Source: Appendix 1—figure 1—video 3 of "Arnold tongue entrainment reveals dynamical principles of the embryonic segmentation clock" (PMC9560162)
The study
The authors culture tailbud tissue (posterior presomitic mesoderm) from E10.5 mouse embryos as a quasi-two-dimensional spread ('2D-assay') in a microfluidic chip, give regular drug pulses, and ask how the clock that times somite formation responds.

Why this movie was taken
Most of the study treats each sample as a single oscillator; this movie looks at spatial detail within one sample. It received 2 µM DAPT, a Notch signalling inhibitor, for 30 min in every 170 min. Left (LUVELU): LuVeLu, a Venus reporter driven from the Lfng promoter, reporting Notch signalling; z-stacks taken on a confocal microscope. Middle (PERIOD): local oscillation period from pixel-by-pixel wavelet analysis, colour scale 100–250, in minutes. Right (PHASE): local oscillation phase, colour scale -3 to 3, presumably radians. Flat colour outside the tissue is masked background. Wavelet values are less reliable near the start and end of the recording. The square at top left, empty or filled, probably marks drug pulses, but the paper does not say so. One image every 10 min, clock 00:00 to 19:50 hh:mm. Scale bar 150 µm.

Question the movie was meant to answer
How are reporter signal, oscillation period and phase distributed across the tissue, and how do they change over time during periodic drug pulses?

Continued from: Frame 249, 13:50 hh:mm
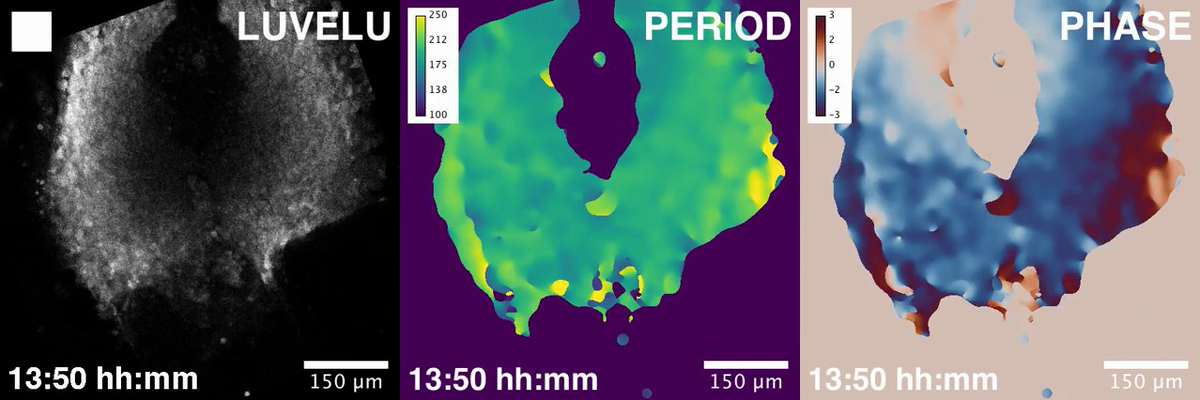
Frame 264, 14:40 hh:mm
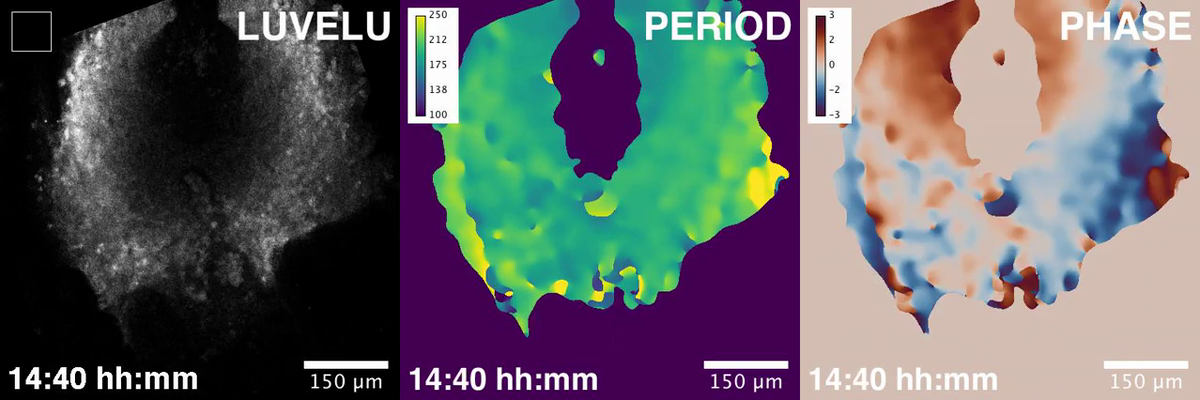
The interior cells finish their rise toward the sixth Lfng peak as the presumed fifth DAPT pulse ends (off by 14:20), but they now run late relative to the drug. Many were near −1 at pulse end, whereas at the same point of the fourth pulse they were about 0, and they approach 0 only around 14:40–14:55, some 185–200 min after the last crossing. The rhythm has slowed past 170 min here, and the LuVeLu rise is small on the notch side and barely visible on the leading side.

The peak again passes outward. Cells beside the cleft are past it, near +1.5 on the leading arm and +1 across from it, and the dim zone around the cleft widens while LuVeLu stays bright in the leading flank. Outer notch-side cells map around −2 to −3, as if starting an upswing, but their LuVeLu keeps falling and is now about a quarter of its level at 09:00. They may be shutting Lfng off and leaving the cycle, as maturing presomitic cells do in other work (zebrafish, PMC11643631), so their phase is a weak guide. Below the cleft, patchy phases differing by about 1 radian could reflect weaker coupling or noisy fits.

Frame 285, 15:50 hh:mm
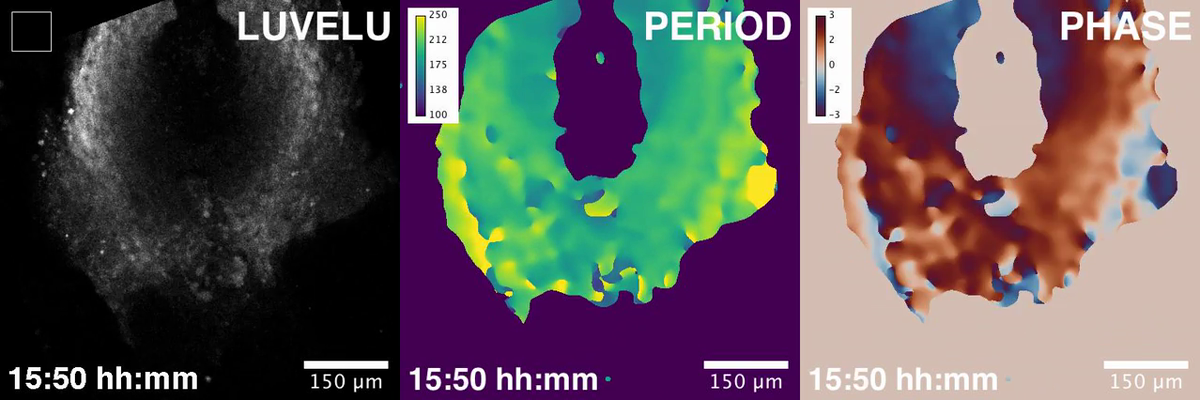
The cells beside the cleft pass their sixth trough and start switching Lfng back on, while the wider interior is still shutting it down with no drug apparently present. Leading-arm cells wrap around 15:20–15:30 and reach about −2.5. Those across the cleft follow by 15:50, while the tissue below the cleft dims and is mostly only around +2 to +2.5.

The clock was read one drug interval earlier at 13:00. Cells beside the cleft now stand about 0.3–0.6 radian behind where they were then, a slip of only 10–15 min, whereas the wider interior has lost about 1.1 radians and the outer notch side more. Cells near the cleft thus cycle at about 180–185 min, closest to the drug interval, while tissue farther out falls behind.

Mapped periods agree, rising from about 175–190 min near the cleft to about 200 min in the interior and above 220 min outside. The outermost LuVeLu has only fallen since noon on the clock, without a clear trough or new rise, so those longest periods may describe cells switching the reporter off. Such cells may be maturing toward an anterior-like state, which slows the clock and then stops it.

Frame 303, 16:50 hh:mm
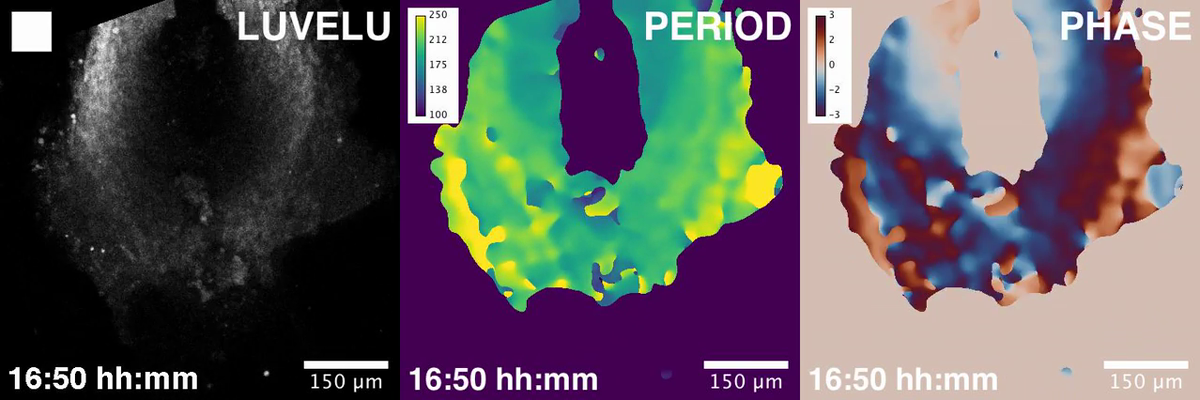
The cells beside the cleft stay closest to the drug's timing, while the wider interior slips further behind it. When the presumed sixth DAPT pulse arrives (on by 16:30), the leading arm is near −1, reaching about 0 in places by 16:50, with cells across the cleft near −1. They are roughly 0.5 radian later than at the fifth onset, a slip of about 15 min. Much of the wider interior instead meets this pulse around its trough, near ±3, where it was at about −2 last time. Its mapped wraps are now roughly 205–215 min apart, so the pulse is not holding these cells to 170 min.

LuVeLu rises again only near the cleft, in the leading arm and faintly across from it. Elsewhere it fades through both the mapped trough and the mapped upswing. Outer notch-side cells are close to their lowest level and show no cycle, so their phases are probably fits to a nearly flat signal.

LuVeLu is very weak right around the cleft, where these cells probably cycle at low amplitude. A dim, cycling centre also appears in the study's DMSO control explant, so DAPT need not cause it. It may mark posterior-like tissue, which sits centrally in flat tailbud explants (PMC8048467), although thinning could also dim it.

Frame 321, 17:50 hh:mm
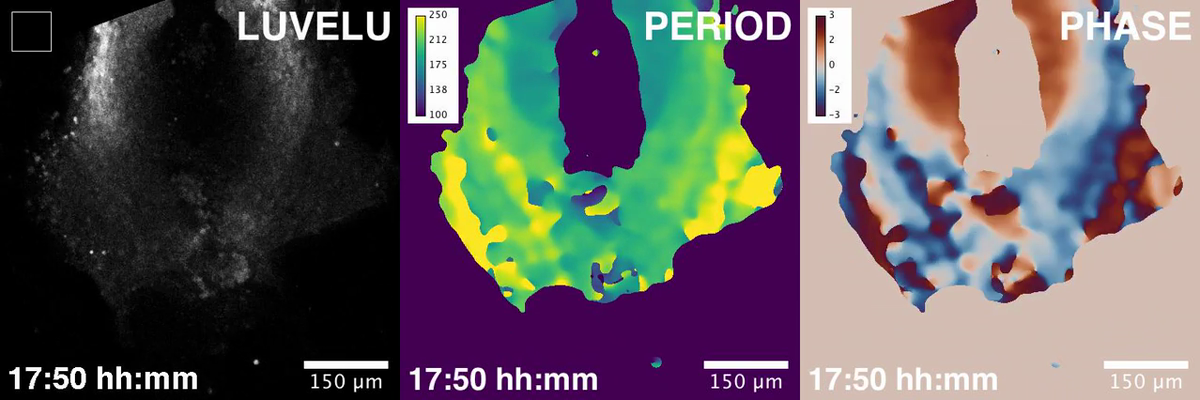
The cells near the cleft pass the next Lfng peak outward, as a front of successively later clocks, while the presumed sixth DAPT pulse ends (off by 17:10). Leading-arm cells cross phase 0 around 17:00 and those across the cleft around 17:10–17:20. They reach about +1 to +2 by 17:50, when cells somewhat farther out on each side are only near 0. LuVeLu supports this order: the inner tissue is dark, and the bright band on the leading flank narrows toward its outer edge. Fixed timing differences, steepened by slower outer clocks, can produce such a front without a travelling signal.

The pulse causes no visible phase jump. Both sides of the cleft cross 0 about 180–185 min after their last peak, so they lag the drug by some 10–15 min per cycle. The wider interior maps from its trough to about −2 to −1 and the outer notch side nears its wrap, but LuVeLu in both simply fades, with no upswing to match. The clock may still run there below detection, or may have stopped. Patchy phases below the cleft remain uncertain, and fits lose reliability toward the recording's end.

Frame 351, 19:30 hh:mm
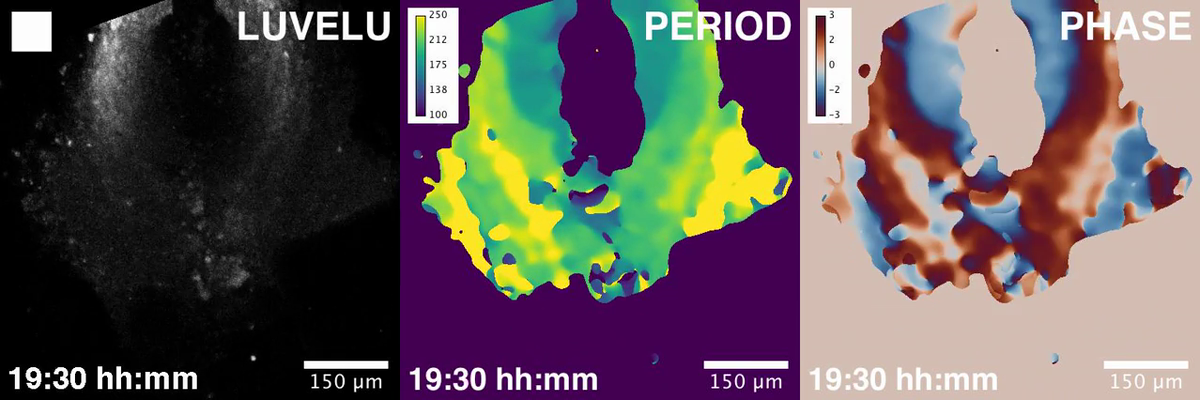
The cells beside the cleft go through another trough and turn Lfng back on as the presumed seventh DAPT pulse begins (on at 19:20). The leading arm wraps around 18:25–18:30 and cells across the cleft around 18:40–18:55, each about 180–185 min after its last trough, and LuVeLu recovers in step. They are now near −1 and −2 to −1.5, about 0.4 radian later than at the sixth pulse but still in the upswing, so this inner tissue stays loosely tied to the drug while slipping slowly behind it.

A band just outside them meets the pulse near +2 or beyond, before its trough, and LuVeLu there dims. The wider interior, mapped at roughly 0 to +1.5, met the sixth pulse near its trough and the fifth in early upswing, so its fitted rhythm is not held to 170 min. Its LuVeLu has only faded since the last pulse, however. Outer notch-side tissue, with periods at the top of the scale, is dim and nearly flat.

The simplest reading is that cells leave the visible cycle from the outside in, as expected if maturity is graded, while those by the cleft keep going. The patchwork below the cleft and fits this close to the end remain unreliable.

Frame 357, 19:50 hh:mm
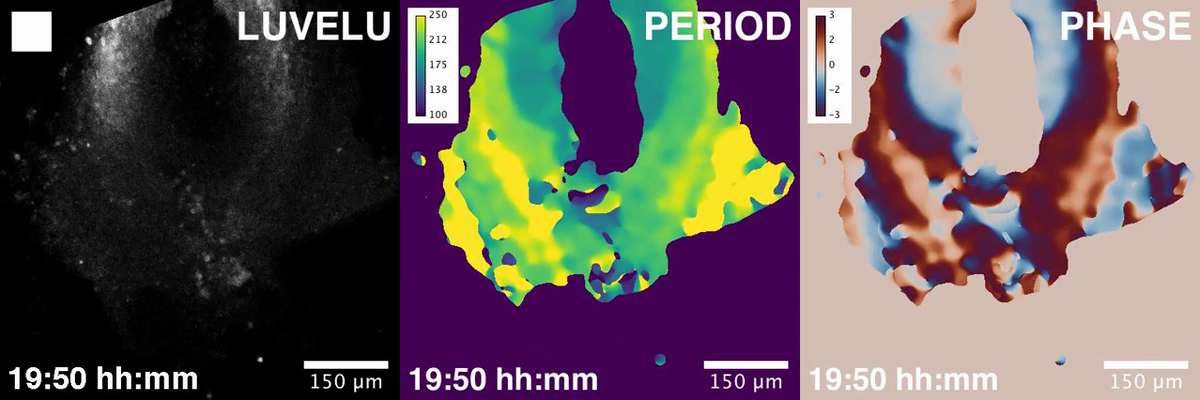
The cells beside the cleft continue turning Lfng on with the presumed seventh DAPT pulse still present, while those just outside finish shutting it down. In 20 minutes the leading arm goes from about −1 to −0.5, the cells across the cleft from nearly −2 to about −1, and the surrounding band reaches its trough near ±3. This is about the advance their mapped periods predict, so the pulse causes no visible jump, and LuVeLu rises in the arm as its phase predicts.

Read outward, mapped phase falls through ±3, +2 and 0 to about −1 or −2, which would place the outermost cells nearly a full cycle behind the inner ones. Intact presomitic mesoderm builds a gradient of that order. Only its inner part rests on visible cycling, because LuVeLu farther out is faint and nearly flat. LuVeLu stays bright along the leading flank, including cells near their trough, so brightness partly reflects regional baseline.

Overall, DAPT pulses appear to have slowed and roughly paced the tissue at first, and the cells beside the cleft stayed closest to that pace. The outer tissue slowed and then lost its visible rhythm. Slow edges, outward phase bands and a dim centre also develop in the study's DMSO control explant, so those features do not need DAPT.

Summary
Cells in this tailbud explant cycle Lfng expression through delayed Hes7 repression, with Notch signalling driving the genes and coupling neighbours (known from other work). LuVeLu reports that rhythm. The interior began nearly in phase, with cycles of about 150 min, as the explant spread. Presumed DAPT pulses came every 170 min from 02:20. The interior met the second to fourth at similar phases, about −1 to −1.7, as pacing would require, but its cycles kept lengthening, from about 160 to 170 to 185 min. No pulse caused a visible phase jump, and none erased the lag between flanks, clear by 06:30–07:20.

After about 13:00 the tissue separated. Cells beside the cleft kept cycles of about 180–185 min, slipping only 10–15 min per pulse, while the wider interior slowed to about 200 min and drifted. LuVeLu also faded from the outside in: the outermost notch side fell from about 09:00, and after about 15:00 a clear rise and fall remained only near the cleft. By 19:50 mapped phase spanned nearly a full cycle from cleft to edge, but its outer part fits a faint, nearly flat signal.

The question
Largely answered for distribution. Periods are fairly uniform at 07:20 and 11:30, yet phase already differs between flanks by about 1–3 radians. By 14:40 longer periods and later phases occupy the outer tissue. LuVeLu follows phase until about 12:00; later, outer phases and periods no longer match a visible cycle. So the sample behaves as one approximate oscillator only for a time. Drug pacing is supported but not proved. In the study's DMSO control explant, which had the same pulse schedule, the central tissue cycles at about 137 min until mid-recording and about 150 min late, and pulses catch it at a steadily drifting phase. Here cycles lengthened and recurred near the pulses for about three cycles, then overshot 170 min. This compares one explant with one, and early, late and edge fits are weak.

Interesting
Outer cells slow, then lose their visible rhythm. They may be maturing toward an anterior state, where clocks slow and arrest; in flat tailbud explants the periphery expresses Mesp2 (PMC8048467). The control's edges also slow, but its outer band stays bright and its interior keeps cycling, so DAPT may hasten the loss, or this explant may simply be less healthy. The fading is certain, its cause is not. Tracking single cells with a Mesp2 reporter, with and without DAPT, in several explants would separate these.

The flanks keep different timing, with the leading flank ahead from about 05:00 onward. They could differ in starting phase, axial position or drug exposure. The offset is fairly certain because LuVeLu and phase agree at 07:20. Rotating explants relative to flow and mapping their original orientation would test these explanations.

Cells around the cleft become dim yet keep cycling. The control has a dim, cycling centre too, so DAPT is not required. They may be posterior-like, cycling at low amplitude, or simply thinned tissue. A constitutive nuclear marker for normalization, plus staining for T/Brachyury and nascent Lfng transcripts, would distinguish these.

